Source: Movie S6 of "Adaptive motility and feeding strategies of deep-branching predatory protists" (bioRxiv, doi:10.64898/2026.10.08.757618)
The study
The authors film and track excavates, single-celled flagellates with two flagella and a ventral feeding groove that eat bacteria, in laboratory batch cultures, and measure how they move, feed and spread over surfaces. This movie is of the marine species Jakoba libera.

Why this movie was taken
It follows individual cells on a bacterial biofilm at the bottom surface of a 6-day-old culture. The authors call cells 'feeding' when they stay attached to the surface, and 'foraging' when they move along it, attaching and detaching. The image is greyscale, without a described fluorescent label; a 40× objective was used. Two excavates are highlighted by coloured tracks, teal (cell A in the matching figure) and brown (cell B). Other cells carry grey rings, which the text does not explain. Single panel, after an opening title card with a drawing of a cell. Recorded at 0.35 frames per second (about 2.9 s apart); the printed clock, apparently h:min:s, reads 00:07:04 at the end. Scale bar 20 µm.

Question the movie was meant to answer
How do individual J. libera cells move over and use a bacterial biofilm when other cells are nearby?

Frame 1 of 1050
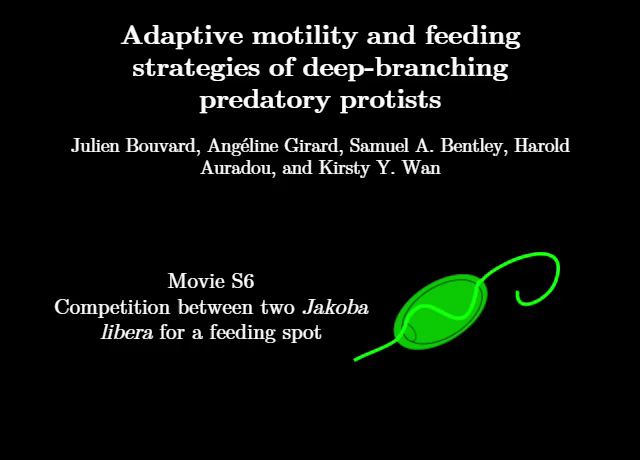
Jakoba libera is a small marine flagellate that catches bacteria with a feeding groove along its ventral side, and the opening drawing shows the parts that do the work. One flagellum extends freely from the front of the cell and curls, while the second runs as a wave along the groove and trails out behind. In jakobids and related excavates, the posterior flagellum beats inside the groove and carries a vane; it draws water through, and bacteria swept in are engulfed toward the groove's rear, probably where the drawing marks a small compartment. An attached cell can spend its beating on pumping water rather than travelling, whereas a detached cell can reach new prey.

On a 6-day-old biofilm, each cell therefore faces a choice between staying attached to feed and moving on to forage. Food is probably patchy there, and neighbours may deplete or occupy good sites. The title calls what follows competition between two cells for a feeding spot. That is the authors' interpretation, to be tested against how long each cell stays, who leaves, and whether departures follow encounters.

No living cell is visible yet, so this frame establishes only the anatomy and the question, not whether either cell is feeding or foraging.

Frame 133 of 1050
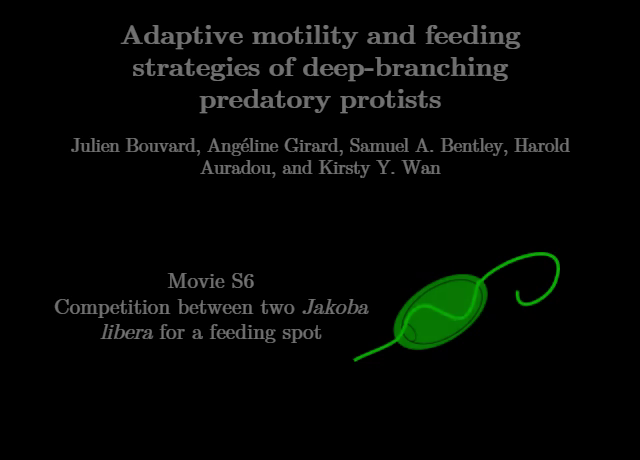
No living Jakoba has appeared yet: the drawn cell keeps the same anatomy while the title card fades out, so this interval says nothing about attachment, foraging or encounters. The dimming is a transition between card and recording, not a change in any cell, and the recording's own clock has not begun.

When the biofilm appears, the starting state of the two cells will matter most. If one is already attached and the other arrives later, a departure soon after contact would fit competition for the site. A cell that leaves without a neighbour close by would instead suggest local depletion of bacteria or spontaneous switching between feeding and foraging. With images about 2.9 s apart, individual flagellar beats will be missed, so feeding will have to be inferred from how long a cell stays in place rather than from seeing bacteria captured.

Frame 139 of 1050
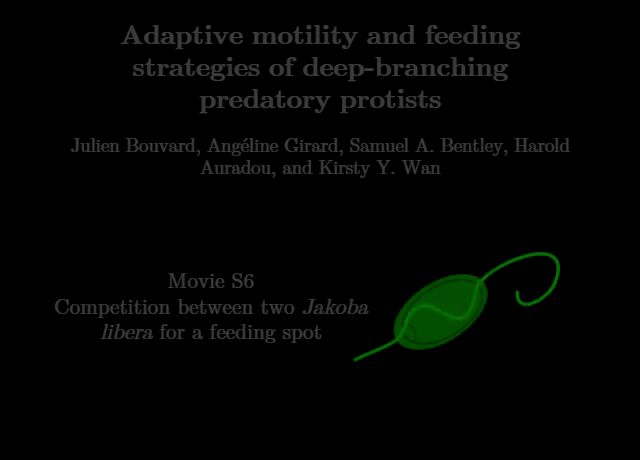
The Jakoba cells have still not come into view: only the drawn cell is present, unchanged in anatomy as the card fades further, so nothing can yet be said about who is attached, who is foraging, or whether any two cells meet. The drawn flagella keep exactly the same curves, so they illustrate where the flagella sit and carry no information about beating.

One caution for the coming recording is that staying put is necessary for feeding as the authors define it, but does not prove that bacteria are being eaten. An attached cell could be pumping water through its groove with little prey left, or resting. Competition would be better supported if an arriving cell settled at the very place another had just left, and if such replacements followed close approach more often than chance encounters on a crowded surface would predict.

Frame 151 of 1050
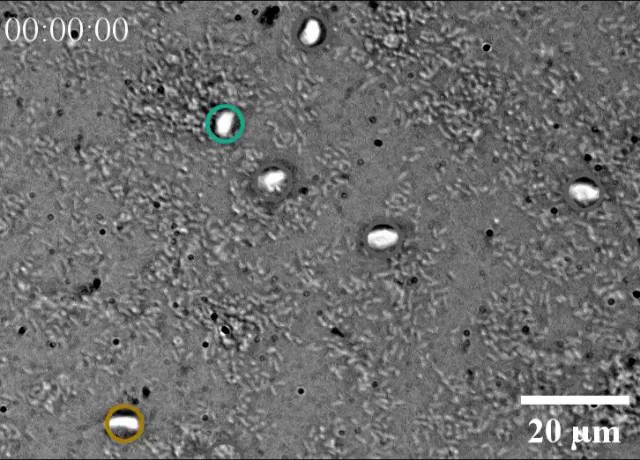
The living system now appears: six clear Jakoba cells, each about 4–6 µm long, lie among rod-shaped bacteria on the culture floor. The bacteria crowd into dense clumps separated by nearly bare patches, supporting the earlier guess that food is patchy. The gaps may have been grazed, or bacteria may never have settled there; one image cannot distinguish these.

Cell A lies at the edge of a dense clump, where a cell pumping water through its groove would probably have many bacteria within reach, although firmly stuck bacteria may be harder to take. Cell B lies about 60 µm away on sparser ground, so the pair is not yet in contact. Cell A's nearest neighbour is an unhighlighted cell roughly 14 µm away, so any later departure must be checked against that cell as well as B. At clock zero, neither cell can yet be called feeding or foraging, because attachment shows only over time.

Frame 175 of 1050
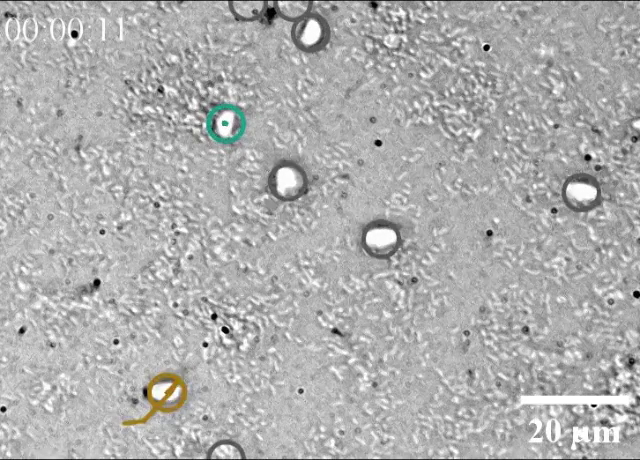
Cell B is foraging: it crosses sparse biofilm in uneven steps instead of holding one site. Over 11 s it advances about 3, then 7, then 2 µm between successive images, turning toward cell A's side of the field, then backs up almost 3 µm along its own path. This is probably flagellar propulsion interrupted by brief surface contact, and the reversal could be a tug from a flagellum still stuck behind or an active change of direction. Images 2.9 s apart cannot separate these.

Cell A keeps its place at the edge of the bacterial clump, so it fits the authors' feeding state, though no capture is visible. Its unhighlighted neighbour shifts back and forth by 1–3 µm and reorients without leaving, as a cell loosely tethered to the surface might. B has closed the gap to A only from about 58 to 51 µm, too far for contact, so its movement began without an encounter with A and is not yet evidence of competition.

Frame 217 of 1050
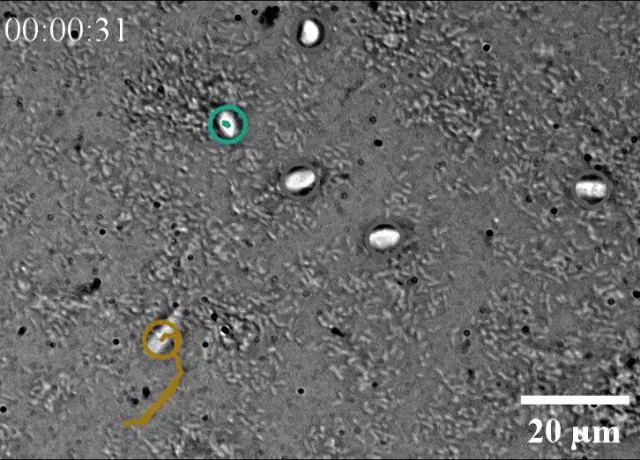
Cell B is still foraging, but by 17 s its reversal has grown to roughly 10 µm, bringing it back close to where it began. It then surges about 11 µm along nearly the same line within one image interval, slows to steps of 3–4 µm, and turns aside near a small bacterial cluster. Retracing one line could mean that a stuck flagellum held the cell on a short leash until it came free. The anterior flagellum is the likelier one, because in the authors' high-speed film of a feeding J. libera the cell swings about its curled anterior flagellum while staying beside one clump; active back-and-forth swimming is also possible. B looks fainter at 31 s, perhaps because it tilts or lifts off the surface, so it has not clearly settled to feed.

Cell A holds its site, changing only its angle slightly. Its unhighlighted neighbour swings and rotates over several micrometres but ends near where it started, and the next cell jumps about 5 µm and returns, which strengthens the loose-tether reading. B is now about 42 µm from A, still without contact, so these turns are not responses to touching A.

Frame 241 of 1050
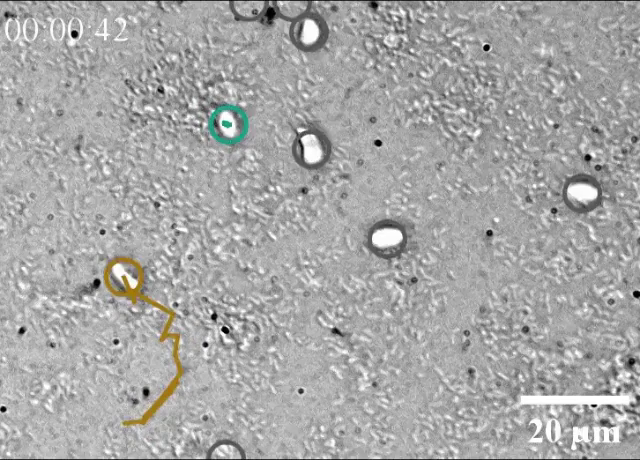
Cell B is still foraging, passing the small bacterial cluster without settling. It moves about 5 µm, turns sharply and advances 9 µm, slips back 2–3 µm, then goes forward another 5 µm. This zigzag probably comes from flagellar swimming broken by brief, partial attachments, with each catch or release turning the cell. B is bright and compact again by 34 s, so its faintness at 31 s was brief, as expected if it had tilted or lifted off.

Cell A remains at its clump edge, consistent with feeding. Its unhighlighted neighbour no longer simply swings about one point: it appears rounder at 34 s, perhaps seen end-on, then drifts 2–4 µm per image to finish about 6 µm from where it started. That weakens the fixed-tether reading and suggests its anchor slipped or was remade. It passes around A at about 14–17 µm, and B is still about 34 µm away, so A has not been contacted.

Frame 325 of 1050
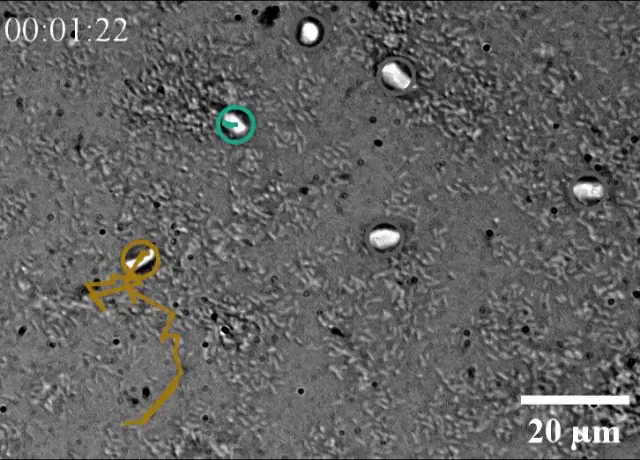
The unhighlighted neighbour has switched to foraging and makes the first close approach to cell A, which keeps its place. By 54 s the two centres are about 8 µm apart, leaving only a few micrometres between the bodies, so their flagella or feeding currents may have met, though neither can be seen. The forager then turns away, passes about 6 µm from the next cell, which also stays, and reaches the edge of another bacterial clump, where it has yet to prove it has settled. Close approach therefore does not by itself dislodge a resident. The turn could be avoidance, deflection by A's current, or an ordinary random turn.

A shifts only 1–2 µm at 82 s, when the visitor is about 30 µm away, so this is probably a slip or re-anchoring. B doubles back over roughly 10 µm and nets only 4–5 µm in 40 s. That resembles local searching or intermittent tethering. It is still about 30 µm from A, so that pair remains untested.

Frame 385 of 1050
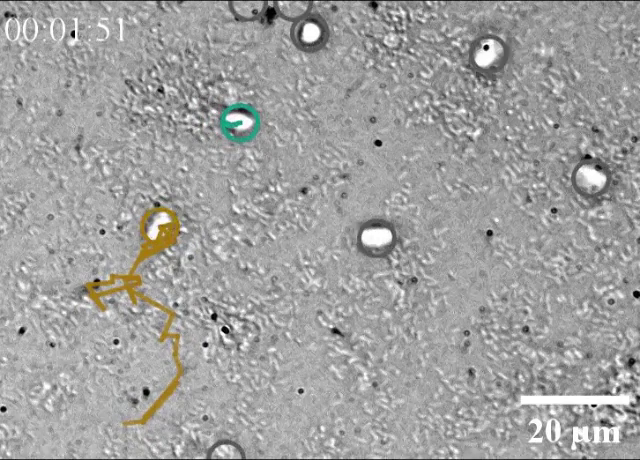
The unhighlighted visitor proves to be still foraging: it does not stop at the second clump, but slips back about 2 µm and then crosses it in uneven advances of 1–6 µm, ending roughly 17 µm from where it began. Dense bacteria alone therefore do not make a Jakoba settle. Perhaps these bacteria are stuck too firmly to be drawn into the groove, or attachment depends partly on chance flagellar contact with the surface.

Cell B now shuttles over a few micrometres. It surges about 7 µm, falls back about 5 µm, and goes out again along nearly the same line, which supports a flexible tether, probably a flagellum that sticks and slips, though active reversal remains possible. By 1:51 B is about 24 µm from cell A, closer but still without contact.

A shifts about 1 µm and turns slightly, keeping its site after almost two minutes, as expected of feeding in the authors' sense. The other residents also only pivot or creep by up to 2 µm.

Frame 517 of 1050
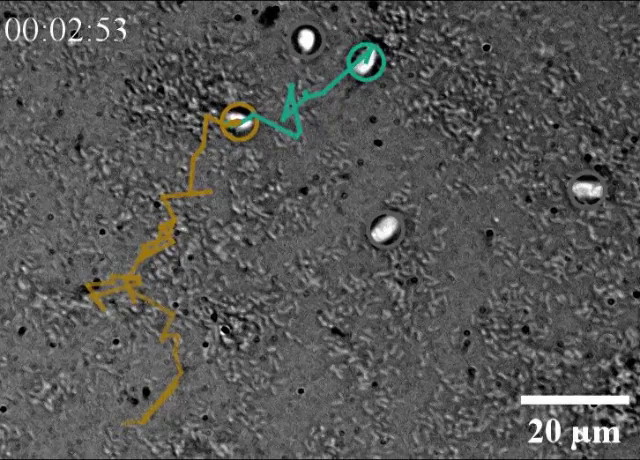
Cell B takes over cell A's feeding place, the first event that meets the test set earlier for competition. At 2:11, A still holds its site at the clump edge while B is about 16 µm away and faint, probably tilted or lifted. B closes to about 8 µm by 2:16 with A unmoved. By 2:19 it has swung round to the clump side, and A has shifted about 2 µm away from it; by 2:22 their centres are only 5–6 µm apart, so the bodies are touching or nearly so. A then jumps about 9 µm and moves off in a zigzag, while B settles within about 1 µm of A's old position and holds it to 2:53, about 30 s in all.

A began to yield with the centres still about 8 µm apart in the images, hardly nearer than the earlier visitor came without effect. Distance alone therefore does not decide the outcome. B's side of approach may matter, if its flagella or feeding current reached A's anchorage. Brief contact between images, or a coincident spontaneous departure, remains possible.

A is now foraging, about 26 µm away beside another clump. B's stay fits feeding, though no capture is visible. The other residents merely pivot, while the earlier visitor has left the field.

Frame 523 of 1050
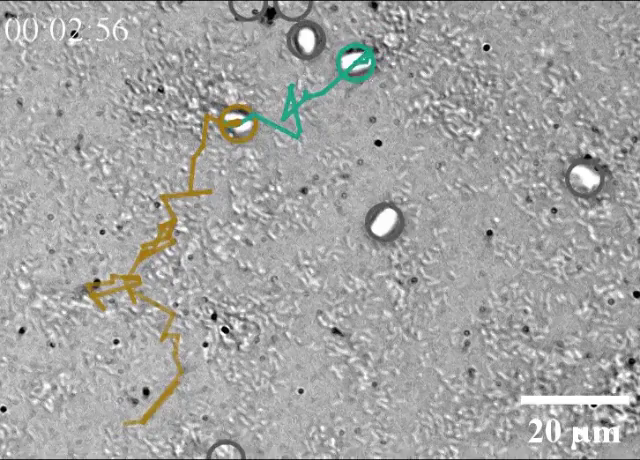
Cell B keeps the feeding site it took from cell A: it moves less than 0.5 µm in this single 2.9 s step, extending its stay to a little over 30 s. That persistence fits feeding in the authors' sense and makes a brief pause during foraging less likely, though whether B is capturing bacteria remains unseen.

Cell A, by contrast, swings to a flatter angle and slips back about 2 µm from the edge of its new clump. It is probably pivoting on a weak or partial attachment, perhaps a flagellum, but one step cannot separate this from the start of another move. A is still about 24 µm from B and makes no return to its old place. It now lies about 10 µm from a resident that stays put. The two residents farther off pivot and shift by 1–2 µm, so small movements like A's also occur without close neighbours. The whole field brightens, so the cells' brighter look is not a biological change.

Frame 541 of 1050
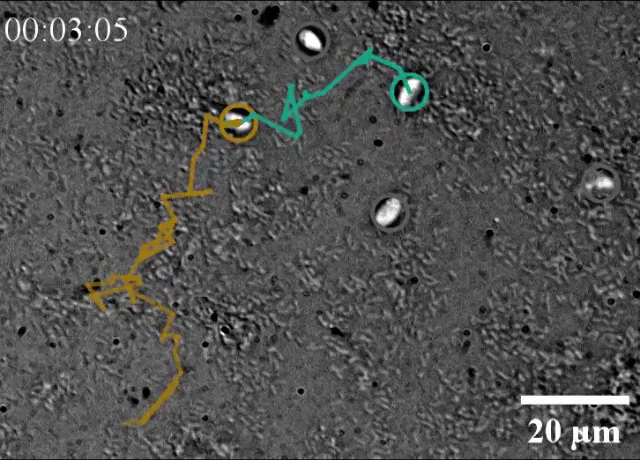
Cell A is foraging again after failing to settle at its new clump. The earlier slip proves to be a brief hitch: A first recovers about 2–3 µm toward the point it had slipped from, then advances roughly 6 µm and turns to cover another 5 µm, skirting the clump and ending beside dense bacteria. Such a recoil followed by release fits a flagellum or cell body that stuck only weakly, though active swimming back and forth could look the same.

No neighbour came closer than about 9–10 µm, so contact was not needed for this departure. That leaves room for A's earlier exit to have been partly spontaneous, although A had held that first site far longer.

Cell B stays in place, with its tenure now about 40 s, which supports feeding over a passing halt. A is about 32 µm away and makes no return. The resident farthest to the side swings, shifts about 3 µm and fades more than B, probably by tilting; the others shift 1–2 µm.

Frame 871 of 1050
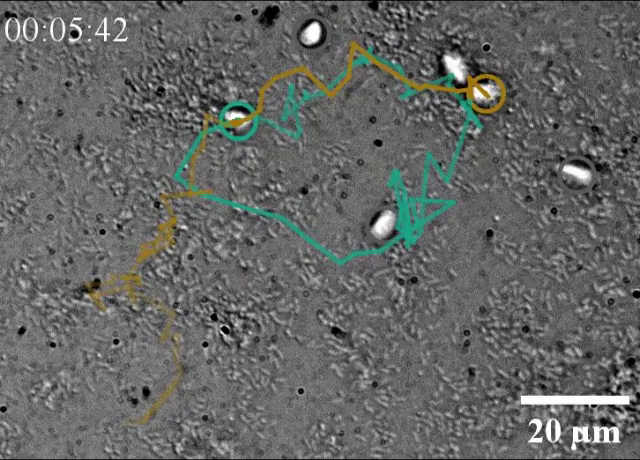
Cell A takes its feeding site back from B, so the first takeover repeats with the roles reversed. B keeps the site until 4:47, almost two and a half minutes. By 4:50, A has jumped to B's clump side, about 8–9 µm away, and B has shifted 2 µm aside. By 4:56, A is within 1–2 µm of its original position and B is retreating on the opposite side. As before, the occupant starts to yield as the incomer arrives, before the bodies are seen to touch. A holds the site to 5:42, consistent with feeding, perhaps because it still offers bacteria that are easy to capture.

A's return ends a wide loop. From about 3:30 to 4:30 it shuttles over up to 13 µm beside a resident on sparse ground, which suggests a tether that sticks and slips, then slides past with the centres only about 5 µm apart. The resident creeps about 7 µm aside but stays in the area and drifts back after A leaves, so even contact-range crowding need not evict a cell.

B later follows much of A's earlier exit path, passing about 7 µm from another resident that stays. By 5:42 it is about 8 µm from a cell that entered at 3:16 and had paused for about a minute nearby.

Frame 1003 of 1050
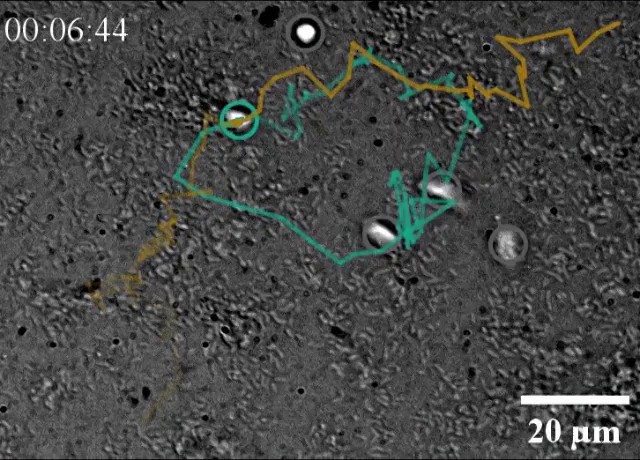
Cell A keeps the recovered site at the clump edge to 6:44, nearly 110 s after its return, which fits sustained feeding better than a pause, though B's own hold was longer. Cell B goes on foraging. It moves out and back between 5:50 and 6:01, netting about 5 µm, then covers roughly 23 µm in a zigzag over the next 12 s and leaves the field just after 6:13, probably because its weak attachments gave way.

The resident farthest to the side, which had pivoted near one spot since the recording began, now leaves. It creeps a few micrometres from about 5:39 and is clearly foraging by 5:59, when no other cell has come closer than about 15 µm. This long-settled cell therefore departs without an encounter, so spontaneous switching, or local depletion of bacteria, is real in this culture.

The newcomer beside B slides to within 2–3 µm of B's last halt after B moves off, and holds it for about 10 s. It sets off between 6:01 and 6:04, while the former resident is still 15–19 µm away, so contact did not drive it out. The two foragers then pass within 6–7 µm and separate to about 15 µm. No neighbour challenges A here. The two remaining residents only pivot or shift a few micrometres.

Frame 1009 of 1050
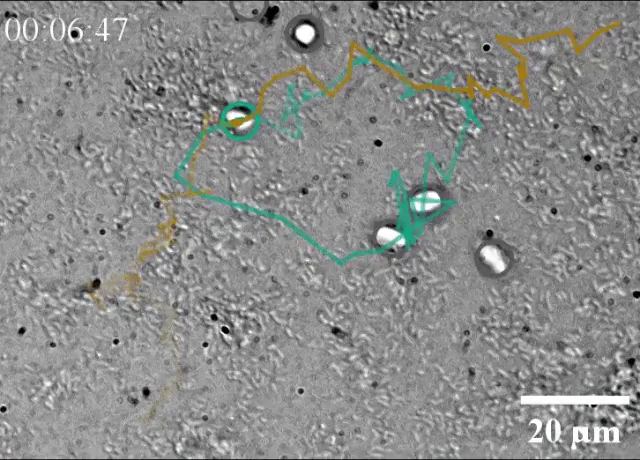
Cell A still holds its recovered site, moving less than 0.5 µm in this 2.9 s step, which fits continued feeding with no neighbour close enough to challenge it.

The activity is among the unhighlighted cells on the sparse ground where A had shuttled. The two cells that had just separated to about 16 µm, probably the newcomer and the later forager, each move nearly 4 µm in almost the same direction, so their spacing does not change. A local current could carry both, but the nearby resident moves another way and the bacteria stay put, so independent foraging steps are at least as likely. The farther of the two goes from round to elongated, probably by tilting back toward the surface.

The nearer one closes on the resident from about 14 to 9 µm, partly because the resident itself swings and slips about 2 µm toward it. The two are not yet in contact, so whether the resident will yield is untested.

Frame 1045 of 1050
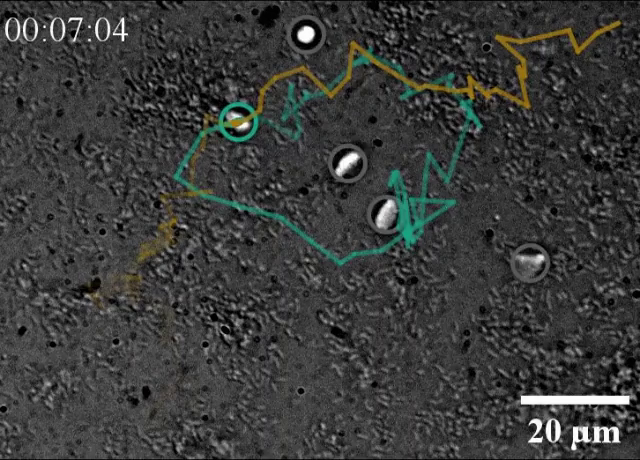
The resident on the sparse ground keeps its place through the close approach. It pivots and creeps about 4 µm, while the forager comes no nearer than roughly 7–8 µm, at 6:56. The forager surges about 7 µm, falls back about 4 µm over two images, then surges another 7 µm and leaves. This out-and-back, close to where A had shuttled, again suggests a flagellum that sticks and slips. The failure to evict matches A's own closer but unsuccessful pass of this cell, so nearness is not enough to displace an occupant. The other forager drifts about 7 µm away and fades more than its neighbours, probably tilting or lifting.

Cell A holds its site to 7:04, about 2 minutes 8 seconds after settling back. The forager has closed from about 38 to 22 µm from it, but the recording ends without contact. The movie therefore shows two takeovers of the same feeding site, first by B and then by A, among many near passes that evicted nobody. Repetition strengthens the case for competition, but at least one long-settled cell left with no neighbour near, so spontaneous switching also occurs.

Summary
Jakoba libera alternates between holding a site on patchy biofilm and foraging by surges, slips and turns. In typical excavates, attached cells beat a vaned flagellum that draws bacteria into the groove (PMC13128348). Cell A kept its place at the edge of a bacterial clump to 2:16, while cell B zigzagged toward it from about 60 µm away. An unhighlighted forager came within about 8 µm of A around 0:54 without displacing it. At 2:19, B reached the clump side of A and A began to shift; by 2:25, A had jumped away and B was in its place, which B held until 4:47. A paused at another clump, left without a close neighbour, and shuttled beside a resident on sparse ground, which crept aside but was not evicted. At 4:50, A arrived on B's clump side and B moved off; A was back by 4:56 and stayed to 7:04. B left the field just after 6:13. A resident far to the side, settled since the start, went foraging by 5:59 with no neighbour near. No bacterial capture was visible, so "feeding" means sustained attachment.

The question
The movie answers partly. Individual cells combine stays of two minutes or more with intermittent foraging, and the same clump-edge site is used in turn by A, B and A again (frames 151–439, 457–757, 775–1045). Both exchanges fit competition, because the occupant starts to move as the other arrives and the arrival settles in its place (frames 439–457, 757–775). In both, the first shift is seen with the centres about 8–9 µm apart, so contact is not shown to be the trigger. Other passes at about 5–9 µm evicted nobody (frames 265, 721, 1027), so proximity alone is not enough. Some departures needed no encounter: A left its second clump with no neighbour within 9 µm (frame 541), and the far-side resident left with none within about 15 µm (frame 907). With one pair and no measure of food intake, displacement cannot be separated firmly from spontaneous switching.

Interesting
First, both incomers reach the site from the clump side, and each departing cell leaves on the opposite side. The incomer may push the occupant, tangle its flagellum or disturb its feeding current. Confidence is low, with two cases. Faster imaging of many encounters could relate arrival angle to exit direction and flagellar contact.

Second, A returns to its old site after a loop of about two and a half minutes. The site may retain accessible bacteria or a favourable attachment surface, or A may have found it by chance. The return is clear; its cause is uncertain. Compare return rates with simulated tracks, and remove or add bacteria at vacated sites.

Third, foragers repeatedly shuttle along nearly the same line over about 4–13 µm. A flagellum that sticks, slips and releases could enforce local searching. In the authors' high-speed film, a feeding cell swings about its curled anterior flagellum while staying beside one clump, so that flagellum is the likelier tether. Confidence in the motion is high, in the tether moderate. Image labelled flagella at high speed, and repeat on non-adhesive surfaces.

